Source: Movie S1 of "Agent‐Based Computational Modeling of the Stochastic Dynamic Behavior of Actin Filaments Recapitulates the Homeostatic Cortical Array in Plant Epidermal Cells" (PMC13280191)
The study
The authors build an agent-based computer model of single actin filament turnover in the cortex of plant epidermal cells, and compare it with live-cell imaging. The original time-lapse data come from an earlier study (Xu et al., 2024).

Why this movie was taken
It is one of several short live-cell examples of single-filament behaviour. It shows a small cortical region of an epidermal cell in a dark-grown Arabidopsis hypocotyl expressing GFP-fABD2, a reporter that labels actin filaments and bundles (bright on dark, greyscale). No mutant or drug treatment is stated for this clip. Imaging was by variable-angle epifluorescence microscopy. Single panel, one frame per second, 15 frames; the printed clock runs from 86 to 100 s. Scale bar 2 µm. A yellow arrowhead added by the authors is visible in the last frame; its meaning is not explained in the caption.

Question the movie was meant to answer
How do individual actin filaments in this region behave over about 15 s, particularly near the marked site?

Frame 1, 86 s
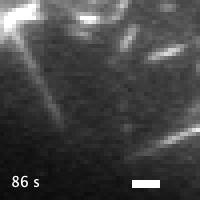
The cortical actin array of this dark-grown hypocotyl epidermal cell is a sparse mix of single filaments and bundles lying just beneath the plasma membrane, and it is continuously rebuilt. From other work on these cells, filaments start from formins or the ARP2/3 complex, either free in the cortex or off the sides of existing filaments. Their barbed ends elongate at roughly 1.5–2 µm per second from a large pool of profilin-bound actin. Capping protein stops growth, and ADF/cofilin cuts filaments along their length, so most last only tens of seconds. GFP-fABD2 binds along filament sides, so its brightness roughly reports how many filaments lie together, although depth in the thin illuminated layer also matters. One frame per second should be fast enough to separate growth, severing and bundling.

At 86 s, one thin, faint, nearly straight filament, probably single, runs about 7–8 µm from a very bright actin structure, likely a bundle, into an almost empty stretch of cortex. A brighter filament or small bundle on the opposite side dims toward its tip, perhaps where fewer filaments overlap. Short bright segments nearby could be fragments, young filaments or parts of longer ones dipping out of the layer. One frame cannot show which ends are growing, or whether the faint filament branches from the bright structure or merely touches it.

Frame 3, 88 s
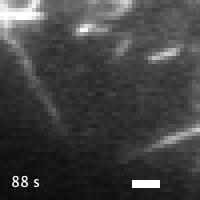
The long faint filament is holding its length rather than elongating. Over 2 s its free end advances by no more than about half a micrometre, close to the uncertainty in locating so dim a tip, whereas a barbed end growing at the usual rate (about 1.7 µm per second in these cells [PMC3426786]) would have added 3–4 µm. That end is therefore probably a capped barbed end or a slow pointed end, and the filament is not visibly severed.

Its other end moves sideways by just under a micrometre as the adjoining bright bundle changes shape, so the filament swings and bends slightly while its far end stays nearly in place. This fits a physical link to the bundle, though a shared push from cytoplasmic streaming or myosin-driven movement could also do it.

Nearby, one short segment dims by roughly a quarter while losing little length (about 1.9 to 1.7 µm), which fits tilting or sinking in the illuminated layer better than loss from its ends. A faint, compact actin spot in the open cortex at 86 s is gone by 87 s, so spots there can come and go within a second without becoming filaments. The filament opposite keeps its dim tip without clear growth.

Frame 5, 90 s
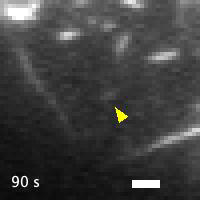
A very faint patch of actin signal is probably appearing in the open cortex just ahead of the authors' arrowhead. It is barely above background at 89 s and slightly clearer at 90 s, but still too dim and short to call a filament. The marker suggests a new filament starting here, away from any visible neighbour. A filament tip entering the illuminated layer would look the same, so sustained elongation is the test.

The long filament loses its visible link to the bundle by 90 s, leaving a gap of dim cortex, while the rest shifts sideways, dims and becomes patchy. Severing near the junction is possible, but so is that stretch sinking out of the layer. Its far end now moves about half a micrometre, so it is less fixed than I suggested.

Nearby, a short segment with a dim tail gives way by 89 s to two separated spots, either broken pieces or moving filaments. The small segment beside them persists, weakening the case for its disassembly.

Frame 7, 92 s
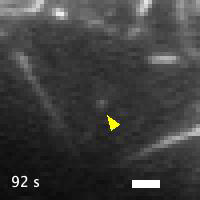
The actin patch at the authors' arrowhead is now real and is beginning to extend. By 91 s it is brighter and about 1.4 µm long, with one end at the place where the patch first appeared. By 92 s its bright part is compact and lies about 1 µm from the first site, toward the long filament, with a barely detectable trace of signal back to where it began. The arrowhead moves with the leading bright part, as it does on the advancing filament tip in the study's companion clips of rapid elongation and capping. A young filament growing from a fixed start fits, but at well under the usual barbed-end rate, which should already have laid down a few micrometres. A carried short filament, or a longer one dipping into the layer, remains possible.

The long filament becomes continuous again, so its earlier patchiness was probably a depth effect rather than fragmentation. Its near end stays put while the bright bundle disperses away, and the persisting gap supports detachment, though not severing specifically.

Among the short segments, one about 1.4 µm long vanishes by 91 s, faster than end depolymerization should allow, suggesting it moved or left the layer. Another, about 2 µm long, only tilts slightly.

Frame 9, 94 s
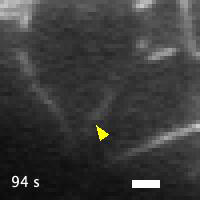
The marked spot has become a short, very faint filament, which supports a new filament starting in open cortex. It is about 2 µm long at 93 s and 2.7 µm at 94 s, up from roughly 1.5–2 µm at 92 s. One end stays within a few tenths of a micrometre of the place where the patch first appeared, while the end the arrowhead follows advances about 0.5 µm per second into the cortex beyond. The followed end is therefore probably the barbed end, and the part behind it brightens as the filament between them becomes visible. This growth is well below the 1.7 µm per second usual in hypocotyl epidermis [PMC3426786]. The dim trace already present at 92 s leaves open a longer filament settling into the illuminated layer.

The filament opposite extends its dim tip roughly 1 µm, through slow growth, sliding or a change in depth. The long filament bends and dims without a clear break. The bright 2 µm segment rotates by nearly 20° with its length unchanged, as a moving stable piece would, and a compact actin spot reaches its end at 94 s, having probably moved about 1.5 µm in one second.

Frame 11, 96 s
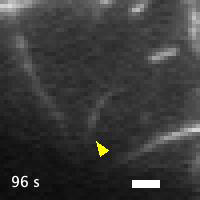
The marked filament is still lengthening, which strengthens the case for growth, though not at a steady pace. It measures about 2.7 µm at both 94 and 95 s, then roughly 4 µm at 96 s, including a very faint tail. In that last second the end followed by the arrowhead advances about 1.1 µm. The opposite end, which had faded by about half a micrometre at 95 s, becomes visible again at its earlier place, so part of the apparent gain is returning signal rather than new polymer. A single barbed end at the followed tip can supply the rest, though part of the filament settling into the illuminated layer would look similar. The filament also swings sideways and becomes curved, as a thin, flexible, loosely anchored filament could under thermal motion or streaming.

The long filament's near end extends about 1 µm toward the retreating bundle in the last second while the gap persists, so a dim link or shared flow remains possible despite apparent detachment. The opposite filament's tip pulls back by about half a micrometre, so its earlier advance was probably sliding or a depth change. The 2 µm segment stays intact.

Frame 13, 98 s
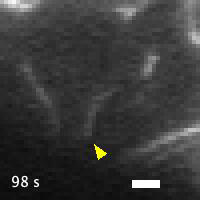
The marked filament adds little measurable length in this interval, staying at roughly 4 to 4.7 µm with uncertain faint ends. At its own earlier pace of about 0.5 µm per second it should have gained only about 1 µm, so this is a probable slowing rather than a proven stop. Its growing end may have paused, been capped or dipped out of the layer. The end followed by the arrowhead advances only a few tenths of a micrometre, with no matching extension at the other. The filament straightens at 97 s, then bends by roughly 45° by 98 s, about a third of the way from its stationary end and without a visible gap, suggesting local drag or a transient attachment rather than severing.

The long filament's near end retreats about 2 µm between 96 and 97 s, then nearly stops. About two thirds of this only reverses the sudden extension of the second before, so a stretch rising into and then leaving the illuminated layer is the likeliest cause. Severing cannot be excluded, but no detached piece is visible.

The stable 2 µm segment pivots about 50° and shifts about 1 µm in the last second, so it is weakly anchored. A dim strand appears alongside the opposite filament at 98 s and may be a separating or neighbouring filament.

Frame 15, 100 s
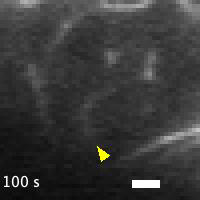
The marked filament has probably stopped lengthening. It stays about 4–4.7 µm long with both ends within a few tenths of a micrometre, whereas its own earlier pace of about 0.5 µm per second would have added about 1 µm. Capping is plausible, but the filament also dims, so an end could be hidden below the illuminated layer. Its bend broadens and shifts sideways by about 0.6 µm without a gap, consistent with a flexible filament held near its ends. Overall, the clip supports appearance in open cortex, slow elongation from one end, then pausing; severing of this filament is not seen.

The long filament pivots between 98 and 99 s. Its far end swings sideways by about 0.9 µm, away from the marked filament, while the near end loses about half a micrometre, and then it holds at about 5 µm as it dims. That is movement more than shortening, so it needs neither severing nor fast subunit loss. A strand about 3 µm long emerges between it and the bundle, brightening along its length, so it more likely entered the layer or peeled from the bundle than grew from a tip. The strand beside the opposite filament also persists.

The stable 2 µm segment rotates further and dims mid-length, without a resolved break. A compact actin spot appears beside it by 99 s and moves about 1.3 µm in the next second, of uncertain origin.

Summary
The plant cortex keeps its actin array dynamic by balancing new filament formation and elongation against capping, severing and disassembly. In other work, formins or ARP2/3 start filaments, barbed ends grow from profilin-actin, capping protein stops them and ADF/cofilin cuts them. Here, single filaments changed within seconds while a brighter neighbour, probably a bundle, persisted from 86 to 100 s with a fluctuating dim tip and a faint strand beside it from 98 s.

A faint patch appeared in open cortex at 89–90 s, began to extend by 91 s and was a filament about 2.7 µm long at 94 s. It reached about 4 µm at 96 s, then stayed at 4–4.7 µm to 100 s while bending and dimming. The long filament lost its visible link to the bright bundle by 90 s. Its visible length fell from about 7 µm at 95 s to about 5 µm by 99 s, with abrupt advances and retreats of its near end that suggest depth changes more than subunit loss, and it pivoted at 98–99 s. A short bright segment stayed put until about 97 s, then pivoted. Filaments moving in and out of the illuminated layer could mimic some of these changes.

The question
Partly answered. The marked site most likely shows a new filament starting away from any visible neighbour, elongating and then pausing (90, 94, 96 and 100 s). The end away from the arrowhead stays within about half a micrometre of the original site, while the end the arrowhead follows moves about 3 µm by 100 s, almost all of it by 96 s. The followed end is therefore probably the barbed end, and in the study's companion clips of rapid elongation and capping the arrowhead likewise rides on an advancing tip. Polarity is unmarked, however, and a hidden filament settling into the layer remains possible. Nucleator, capping and severing cannot be identified, and the clip ends before the filament's fate is known.

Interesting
First, the marked filament's leading end advanced at only about 0.5 µm per second between 92 and 96 s, below the 1.7 µm per second reported for hypocotyl epidermis [PMC3426786]. In the companion clips, marked tips range from about 0.3–0.6 µm per second before a stop to nearly 4 µm per second. Its nucleator may slow elongation, or dim ends may hide growth. The slow rate is fairly secure, its cause is not; two-colour imaging with a tagged formin or ARP2/3 subunit, plus growth rates in mutants, would test this.

Second, the marked filament bent between 97 and 100 s while its ends moved little. Local attachments could hold it while streaming or myosin pushes its middle. The bend is fairly certain, its cause is not; myosin mutants or acute myosin inhibition, with flow tracked simultaneously, would help.

Third, the short segment, about 2 µm long, turned by about 50° between 97 and 98 s, and nearly 20° more by 100 s, with little length change. It could be a stabilized fragment released from one anchor and pivoting on another. The rotation is clear, assuming it is the same segment; stability and anchoring are guesses. Faster imaging with a membrane or capping-protein marker would test them.

